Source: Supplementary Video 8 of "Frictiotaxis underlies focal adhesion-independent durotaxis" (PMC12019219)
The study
The authors place non-adherent Walker 256 carcinosarcoma cells in agarose microchannels (10 x 10 µm, bonded to glass coated with PLL-g-PEG to minimise friction) whose stiffness can be uniform or graded. They test whether and how cells that migrate without focal adhesions respond to the mechanical properties of their surroundings, combining imaging, drug treatments and a physical model.

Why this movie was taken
It belongs to the part examining actomyosin in migrating cells. A Walker cell expressing Lifeact-GFP (labels filamentous actin; the paper treats the signal as the actomyosin intensity field) is filmed live in a channel; the matching figure panel says uniform stiffness. No drug treatment is mentioned. Single panel; fluorescence intensity is shown as a heatmap, dark purple low, yellow to white high. The channel walls are not visible, and the channel runs horizontally. The method gives single-plane images along the cell-agarose interface, every 10-20 s. The printed clock runs from 0 to 29 min. Scale bar 10 µm.

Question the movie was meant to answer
How is the actomyosin signal distributed along the cell over time, and how does that distribution relate in time to the cell's movement?

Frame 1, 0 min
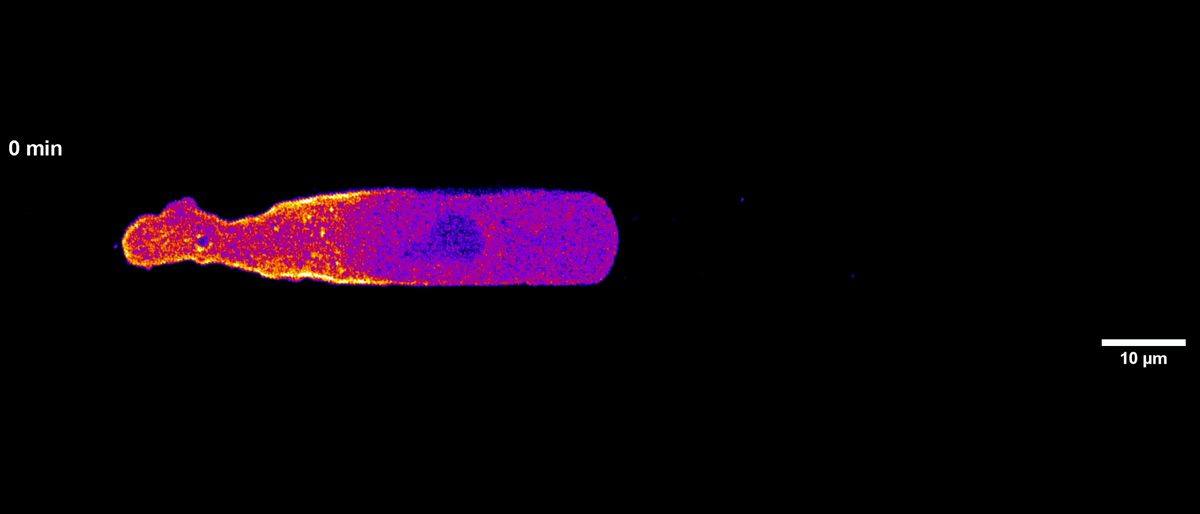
The Walker carcinosarcoma cell is polarised, with its contractile machinery concentrated towards one end, although a single frame cannot show whether or which way it is moving. Lifeact-GFP reports filamentous actin, which the study treats as the actomyosin field; myosin itself is not labelled. In other confined, non-adherent cells, myosin II contracts the cortex at the rear, cortical actin flows backward, and weak friction with the walls turns that flow into forward motion without focal adhesions. This movie probes whether the actomyosin gradient stays put or shifts, and whether it does so before, with or after changes in movement.

Here the cell stretches almost 60 µm and its broad part is about 11 µm across, so it probably fills the channel there and presses on the walls. That part ends in a smooth, blunt cap with sparse F-actin and holds a dim oval that is probably the nucleus, which Lifeact labels poorly. Towards the other end the body tapers away from the presumed walls, F-actin rises sharply, and the cortex is densest along both flanks of the taper. Beyond a narrow neck lies an actin-rich, irregular bulb, probably a contracted, uropod-like rear. If so, the blunt cap is the front.

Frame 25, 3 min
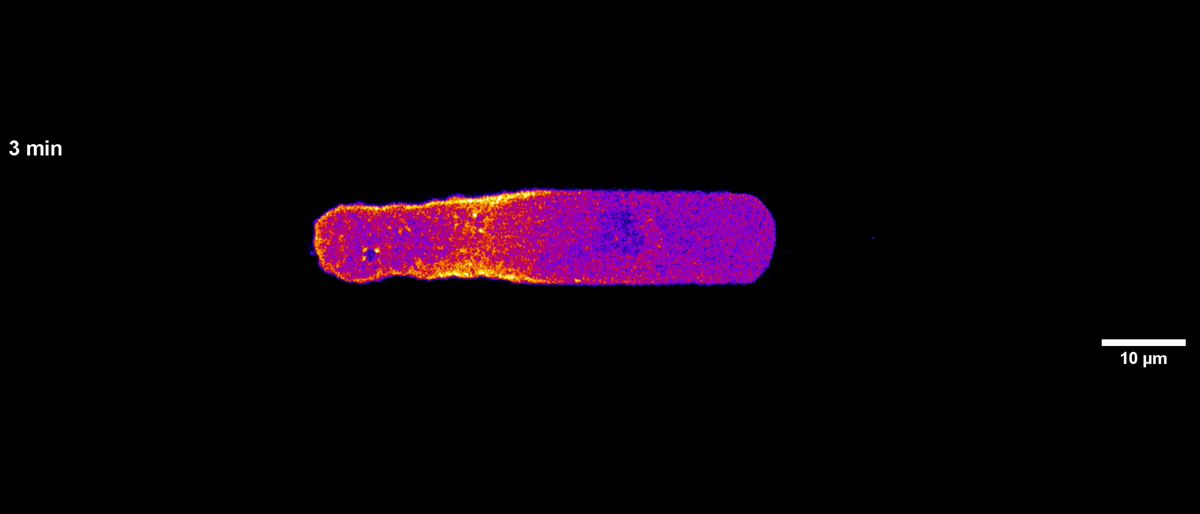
The Walker cell is migrating persistently with its sparse-actin cap leading, which confirms that the blunt end is the front and the actin-rich taper is the rear. The front advances about 19 µm in four minutes, easing from about 5 to 4 µm/min, while the rear gains about 23 µm, so the cell shortens by about 4 µm. The Lifeact-GFP-rich zone travels with the cell behind the nucleus, so the rearward actomyosin bias is sustained. It already weakens, however: the rear half goes from about 1.7 to 1.5 times the front half's signal. Because gradient and speed decline together in a cell that was already moving, this interval cannot show which came first.

Within that bias, F-actin gathers into a clearer band across the taper, while the terminal bulb's interior dims. The neck widens and the bulb merges into a rounded tail, probably as rear contraction shortens the cell and redistributes cytoplasm. The front stays smooth, without visible blebs or an actin-rich lamellipodium, which fits forward motion driven by rear contraction and cortical flow, though flow itself is not clearly resolved here.

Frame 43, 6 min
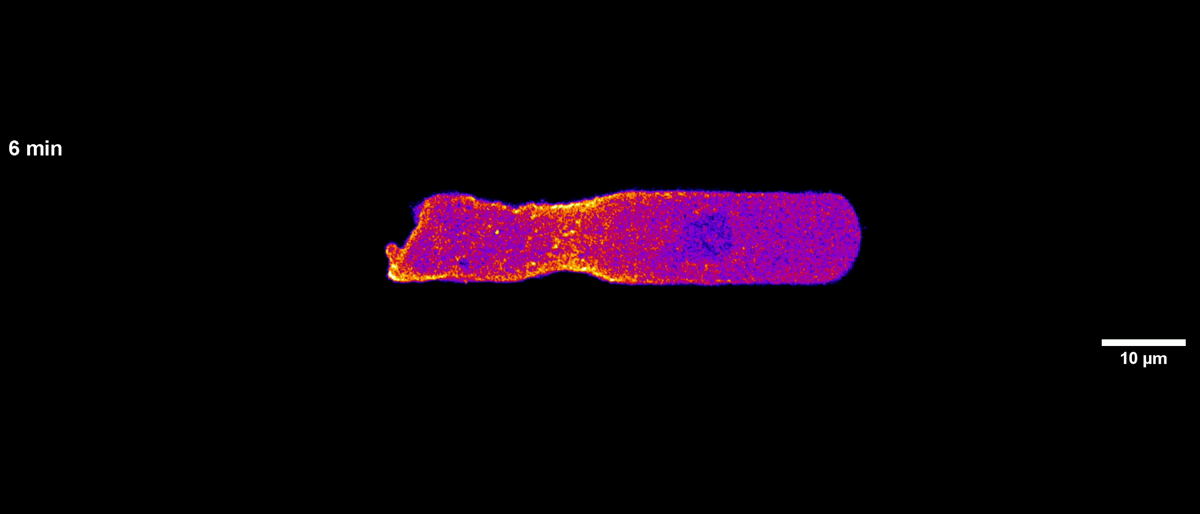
The Walker cell keeps migrating with its front-rear polarity intact, but more slowly: its front advances about 10 µm in three minutes, roughly 3.4 µm/min. The F-actin band and nucleus advance about as far, so the rearward bias is carried with the cell. Meanwhile the front half gains a little F-actin and the rear half does not, so the contrast between the ends shrinks as the cell slows. The band's presence alone therefore does not predict speed; the gradient may follow it better, with no clear lead.

At this band the body narrows from about 9 to 7.5 µm, while the lobe behind it widens to nearly the width of the front body. A contractile cortical ring probably squeezes the waist and pushes cytoplasm rearward, so the earlier widening of the neck was not lasting.

The rear also blebs. An F-actin-poor bulge emerges outside a bright cortex, gains its own actin rim while the old cortex remains visible inside, then shrinks to a bright remnant within about a minute. Another bulge follows, and a small actin-rich projection remains. This suggests high rear pressure detaching or rupturing the cortex, followed by repair; the leading cap stays smooth.

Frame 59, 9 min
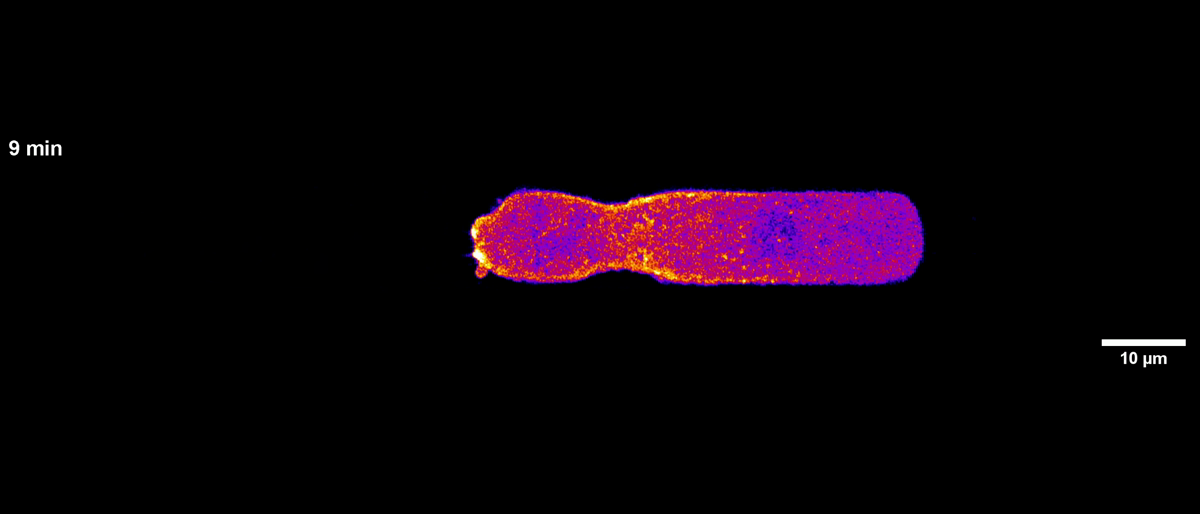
The Walker cell is still crawling front-first and slows only a little more: the leading cap advances about 7.5 µm, near 2.8 µm/min, with no obvious pause. F-actin remains biased behind the nucleus and now also gathers in bright patches at the rear pole, but the overall contrast between the two halves hardly changes. Fine F-actin texture around the nucleus stays nearly still against the channel, whereas texture in the rear lobe moves forward with the cell. Relative to the advancing cell, cortex near the nucleus therefore drifts rearward, as flow-driven propulsion requires.

The rear gains about 10 µm, so the cell shortens by 2-3 µm, mostly behind the waist. There the indentations on the two flanks come to face each other, making a more symmetric constriction about 7 µm wide, as expected of a contractile ring. Its densest F-actin now lies slightly on the nuclear side of the narrowest point.

The slanted rear edge rounds into a tapered end that keeps blebbing. One F-actin-poor bulge appears late and is gone by the end, leaving a dense cortex. Actomyosin probably reseals and retracts these blebs, while the smooth front suggests that pressure is released mainly where the rear cortex contracts.

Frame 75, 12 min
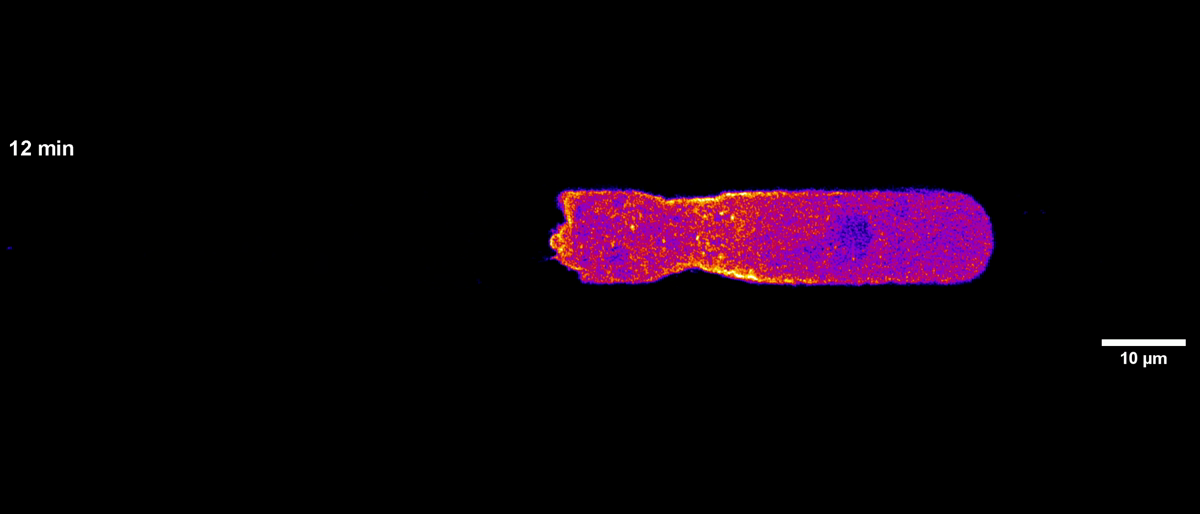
The Walker cell stops slowing and settles into steady crawling, if anything slightly faster: its front advances about 8.5 µm, near 3.2 µm/min, without a pause. Its F-actin bias persists, and both the nucleus and the waist keep pace with the front. The band therefore belongs to the moving cell rather than marking a fixed spot in the channel. Because speed levels off without an obvious change in this band, neither clearly leads the other.

The rear gains nearly 10 µm, so shortening continues behind the waist. There the lobe broadens to about the width of the front body and its interior gains F-actin, while the waist eases slightly and its two indentations become staggered, arguing against a ring that only tightens.

The tapered rear pole is remodelled. An F-actin-poor bulge opens at one corner outside an older cortical arc, a cusp then draws inward between two lobes, and smaller blebs replace them. By the end an actin-rich edge has re-formed, probably through cortical repair and contraction. The front rounds but stays bleb-free.

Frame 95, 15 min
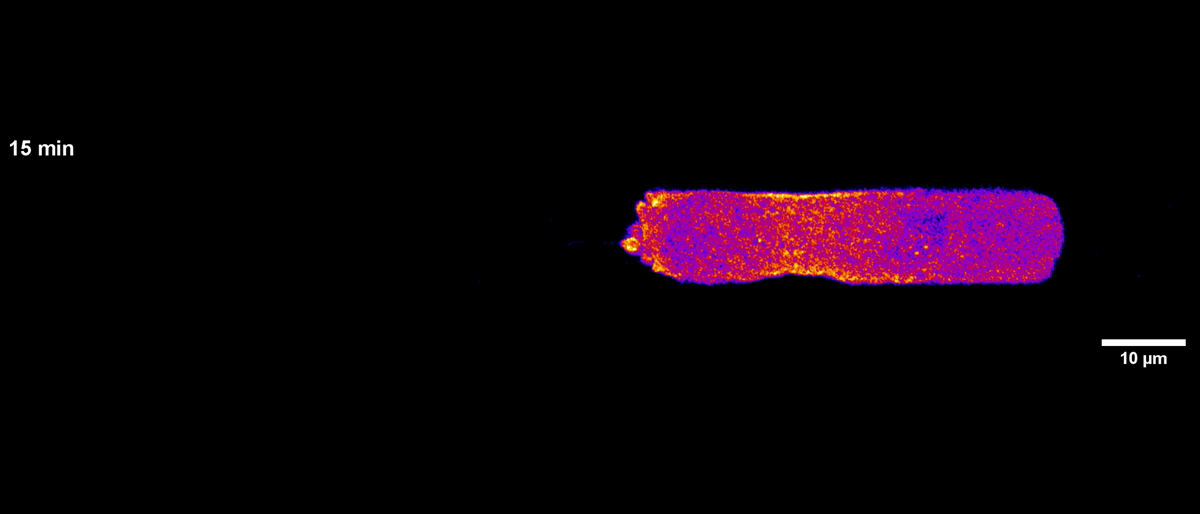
The Walker cell starts to slow again as its waist relaxes: front speed falls from about 3 µm/min to just over 2 µm/min. Front, nucleus and rear all gain roughly 8-9 µm, so the earlier shortening has stopped. The F-actin bias keeps pace with the cell but softens, with signal rising slightly in the front half. Slowing, loss of contrast and relaxation of the waist thus coincide, and none clearly leads.

The waist widens from about 8 to 9.5 µm, and one flank becomes nearly straight. The remaining indentation shifts 3-4 µm closer to the nucleus, into the F-actin band, which becomes more diffuse. Ring-like contraction has probably eased or spread over a longer stretch of cortex.

At the rear pole, a stalked, actin-containing bleb gives way to a broad, F-actin-poor bulge outside an old cortical arc. This bulge gains actin and shrinks to a dense lobe, while faint new blebs open beside it; several small actin-rich ones remain. Cortical rupture and repair probably continue here. A faint trailing thread may be a membrane tether. The front flattens slightly without blebbing.

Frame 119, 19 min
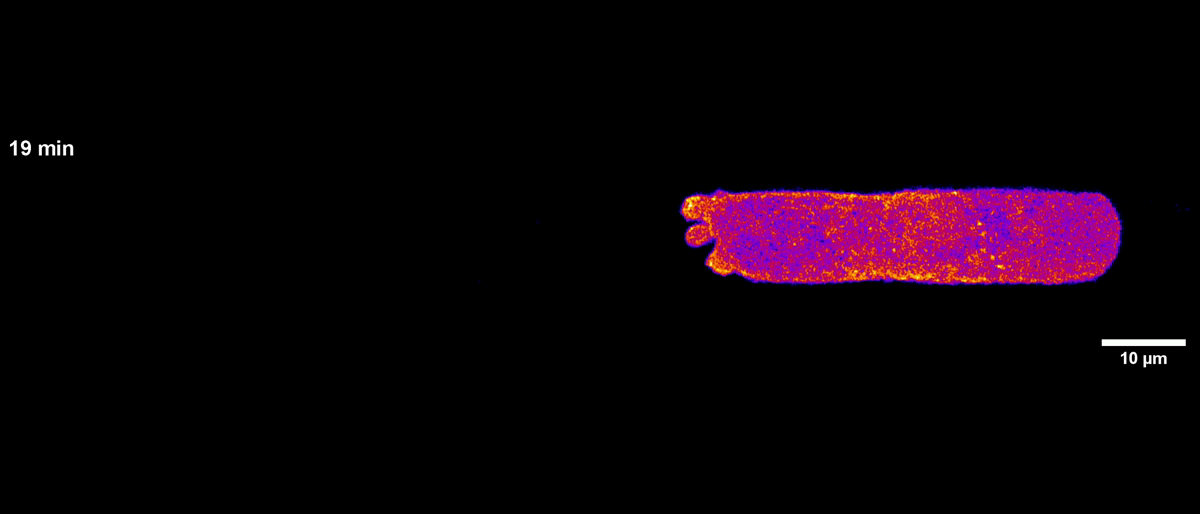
The Walker cell slows further as its F-actin polarity almost disappears. Its front gains about 7 µm, starting near 2.7 µm/min and falling to about 1 µm/min. The F-actin band is broader and lies some 3-4 µm closer to the front, nearly against the nucleus; signal rises in the front half and falls in the rear half until the two differ by only about 5%. The two changes overlap, so this interval shows no clear lead. A weaker, more forward contractile bias could reduce net propulsion, but altered friction could also slow the cell. Fine F-actin texture around and ahead of the nucleus stays nearly fixed in the channel, so cortex still drifts rearward relative to the cell, but only as slowly as the cell itself now advances.

The waist flattens further, to about 10 µm wide, so contraction is probably less focused there. Cell length barely changes because the rear keeps pace overall.

The rear pole still remodels. F-actin gathers at one corner, where a lobe swells above a slanted cortex. A second rounded lobe then forms near the opposite corner, and the edge ends as three actin-rich lobes split by clefts. Their actin content suggests blebs already rebuilding cortex. The front rounds without blebbing.

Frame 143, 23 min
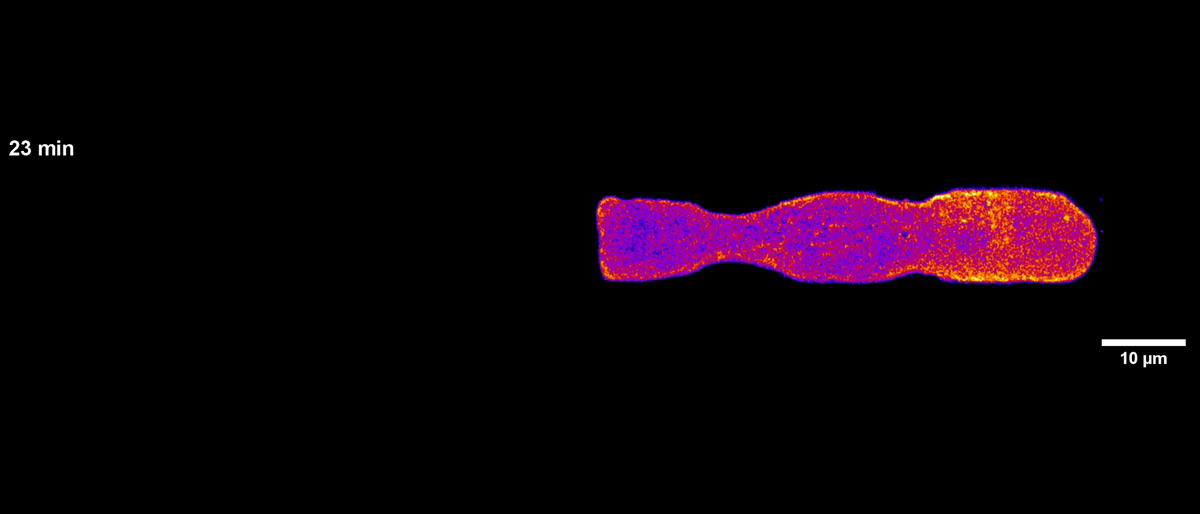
The Walker cell is reversing polarity. Its two halves reach equal F-actin signal while the old front still creeps forward. About a minute later the old rear stops following and expands outward by about 11 µm, fast at first (near 8 µm/min), then slowing. The old front gains only about 1.5 µm in all, stalls, then withdraws 4-5 µm at increasing speed, so the cell first stretches to about 63 µm and ends near 60 µm.

The F-actin gradient then inverts: signal rises across the former front half, while the former rear becomes an F-actin-poor, blunt cap. Average signal over the whole cell hardly changes, pointing to redistribution rather than net gain. The order, with balance first, rear bulging next and front withdrawal last, favours actomyosin redistribution preceding reversal, though one event cannot prove cause.

The new end grows by large blebs beside older cortical arcs, beyond a new neck about 5 µm wide. Pressure generated elsewhere probably inflates this weakened cortex, and blebs that previously retracted now persist. The original waist stays nearly fixed while the ends exchange roles. The trigger is not visible.

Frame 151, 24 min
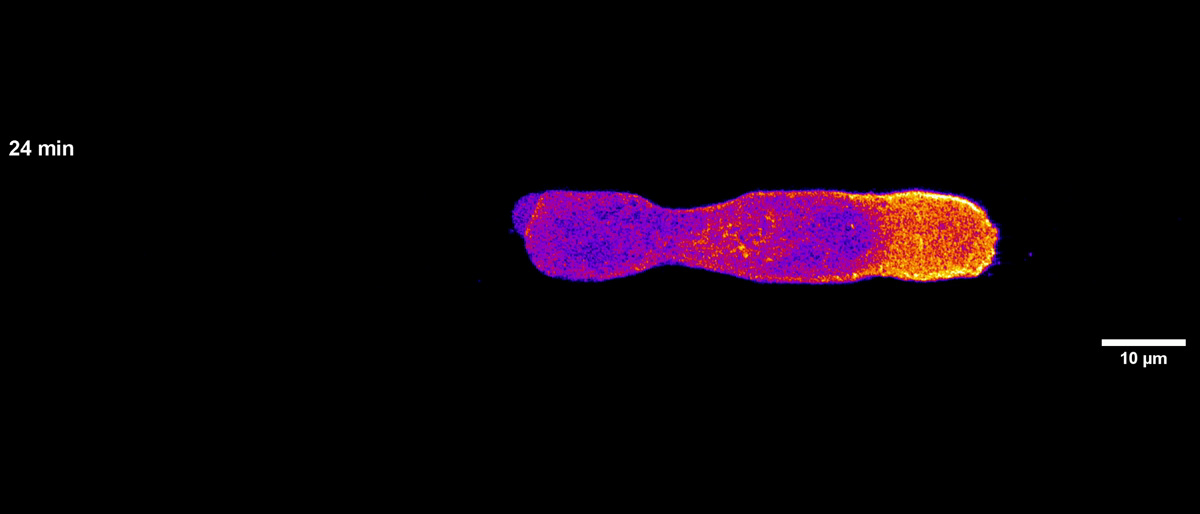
The Walker cell now migrates as a whole in the reverse direction. Its new front advances about 10 µm and its new rear about 12 µm in little more than a minute, roughly 7.5 and 9 µm/min, already faster than the cell's initial 5 µm/min. The F-actin gradient sharpens during this movement: the broad zone in the former front compacts behind the dim, probable nucleus, brightening especially along its flanks and rear edge. Polarity inversion thus precedes sustained reverse migration, while further steepening accompanies it.

The actin-rich rear segment shortens from about 21 to 14 µm, whereas the lobe ahead of the deep neck lengthens. Rear contraction is probably driving cytoplasm forward through the neck, which also moves with the cell.

This front, unlike the original smooth cap, advances with blebs. One bulge is incorporated into a rebuilt edge, then another opens outside an F-actin arc at the opposite corner. The rear no longer blebs visibly; its short spikes are probably retraction fibres or membrane tethers.

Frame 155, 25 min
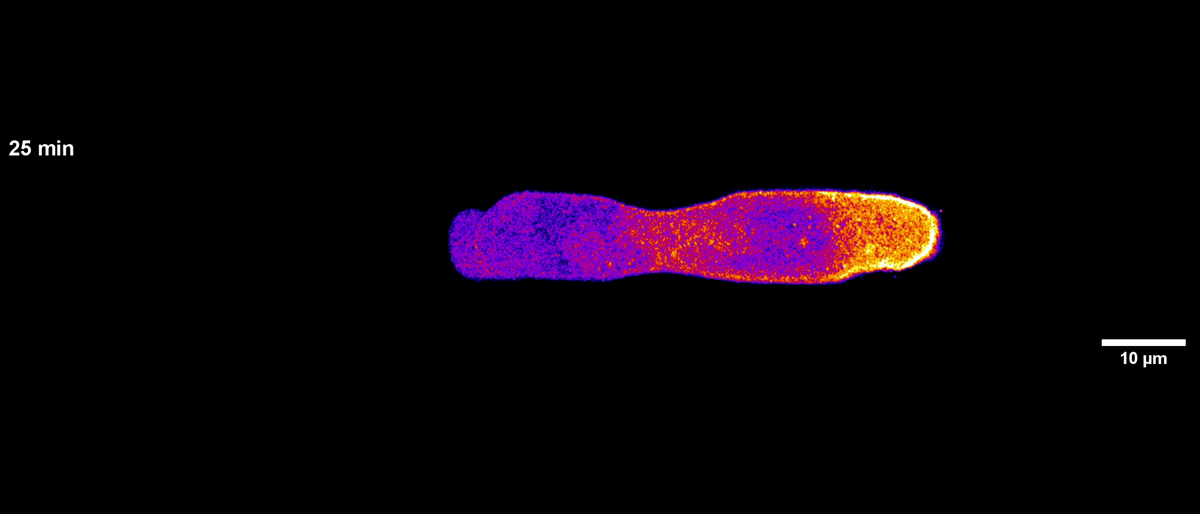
The Walker cell accelerates in its new direction with a steepening F-actin gradient. Its front advances about 7.5 µm and its rear about 7 µm in roughly 40 s, close to 11 µm/min and about twice the initial speed, without visible faltering. At the rear, patchy cortex becomes a continuous, dense F-actin cap, and the segment behind the nucleus shortens slightly. The pole smooths and its spikes mostly disappear, probably as contraction pulls the membrane in. The gradient therefore continues to sharpen after reverse migration has begun.

The neck barely advances, only 1-2 µm, and widens slightly, so, unlike in the previous interval, the cell is moving through it. Granular F-actin signal enters the neck, and the lobe ahead lengthens by about 6 µm. A nearly stationary constriction fits cortex drifting rearward relative to the cell, though flow itself is not clear here.

At the front, the corner bleb gives way to a broader bulge beyond a thin F-actin arc. The arc then fades as the bulge persists, so blebbing still adds length at the sparse-actin end.

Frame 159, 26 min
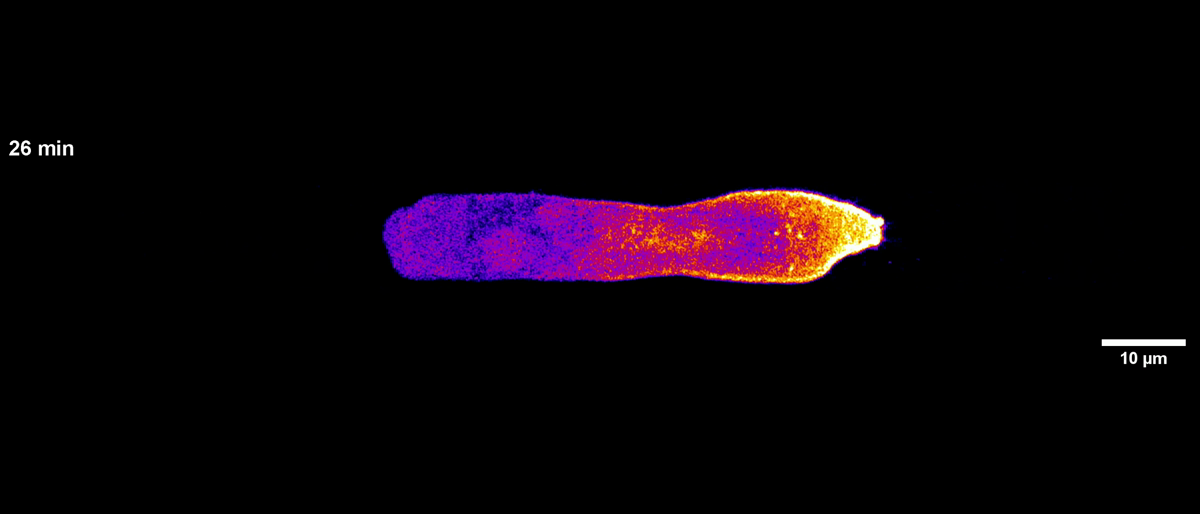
The Walker cell keeps migrating in its new direction while contraction focuses at the rear pole. Its front gains nearly 8 µm and its rear about 7 µm in roughly 40 s (about 12 and 10 µm/min), so length barely changes. The rear's blunt F-actin cap narrows to a conical tail with a tip only about 3 µm wide, and the F-actin along both converging flanks thickens and brightens. Polarity is thus still strengthening well after reversal, probably as actomyosin accumulates rearward and squeezes cytoplasm forward.

Small actin-rich knobs and faint trailing threads return at the tip, probably small blebs or crumpled surface and membrane tethers left as the tail narrows.

The neck still stays nearly fixed in the channel and widens slightly to about 8 µm, while the probable nucleus advances about 5 µm towards it. Fine F-actin texture in the neck also tends to stay in place, though this match is weak. Both again fit cortex held nearly still against the walls, though a local channel irregularity could also fix the neck. The F-actin-poor front advances by bulges that shift between corners.

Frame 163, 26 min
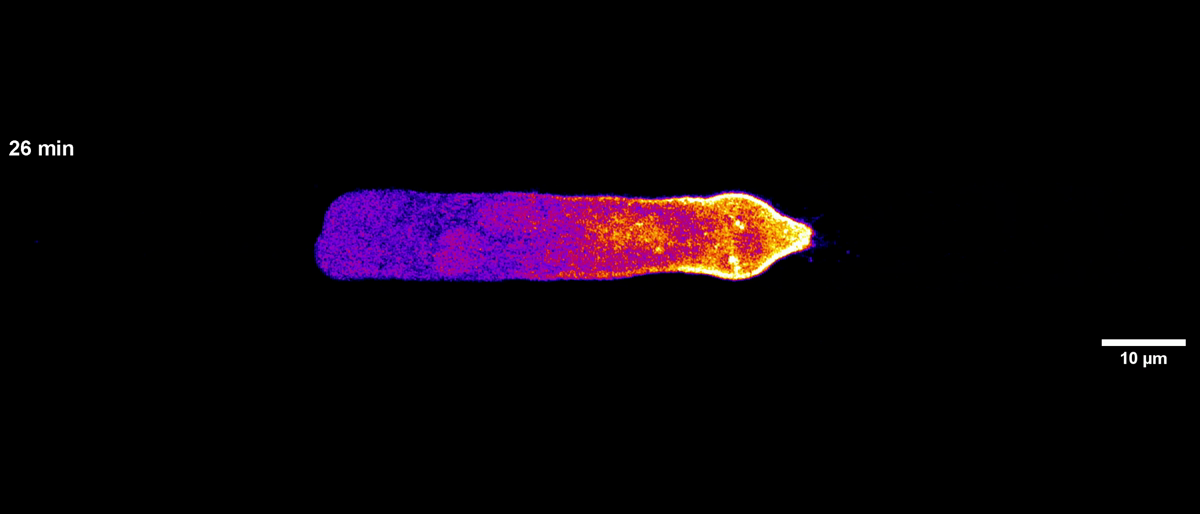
The Walker cell is now at its fastest so far, with its F-actin gradient still steepening. Both ends advance 8-9 µm in roughly 40 s, so whole-cell speed is about 12-13 µm/min, more than twice the initial speed. Higher speed therefore coincides with stronger rearward polarity: the rear half now carries about 2.5 times the front half's signal, against about 1.7 times at the start. Neither clearly leads.

Dense F-actin extends from the conical tail along both shoulders towards the neck, and the segment behind the neck shortens from about 26 to 18 µm as the cell passes through. Rear contraction is probably driving cytoplasm forward, since total length barely changes. The neck stays put but relaxes to about 9 µm, making a rigid channel irregularity less likely, though soft agarose could yield.

The tail tip smooths, leaving short threads and detached specks, probably membrane tethers and their remnants. At the F-actin-poor front, a broad bulge gives way to another at the opposite corner, so expansion remains bleb-like, without an actin-rich protrusion.

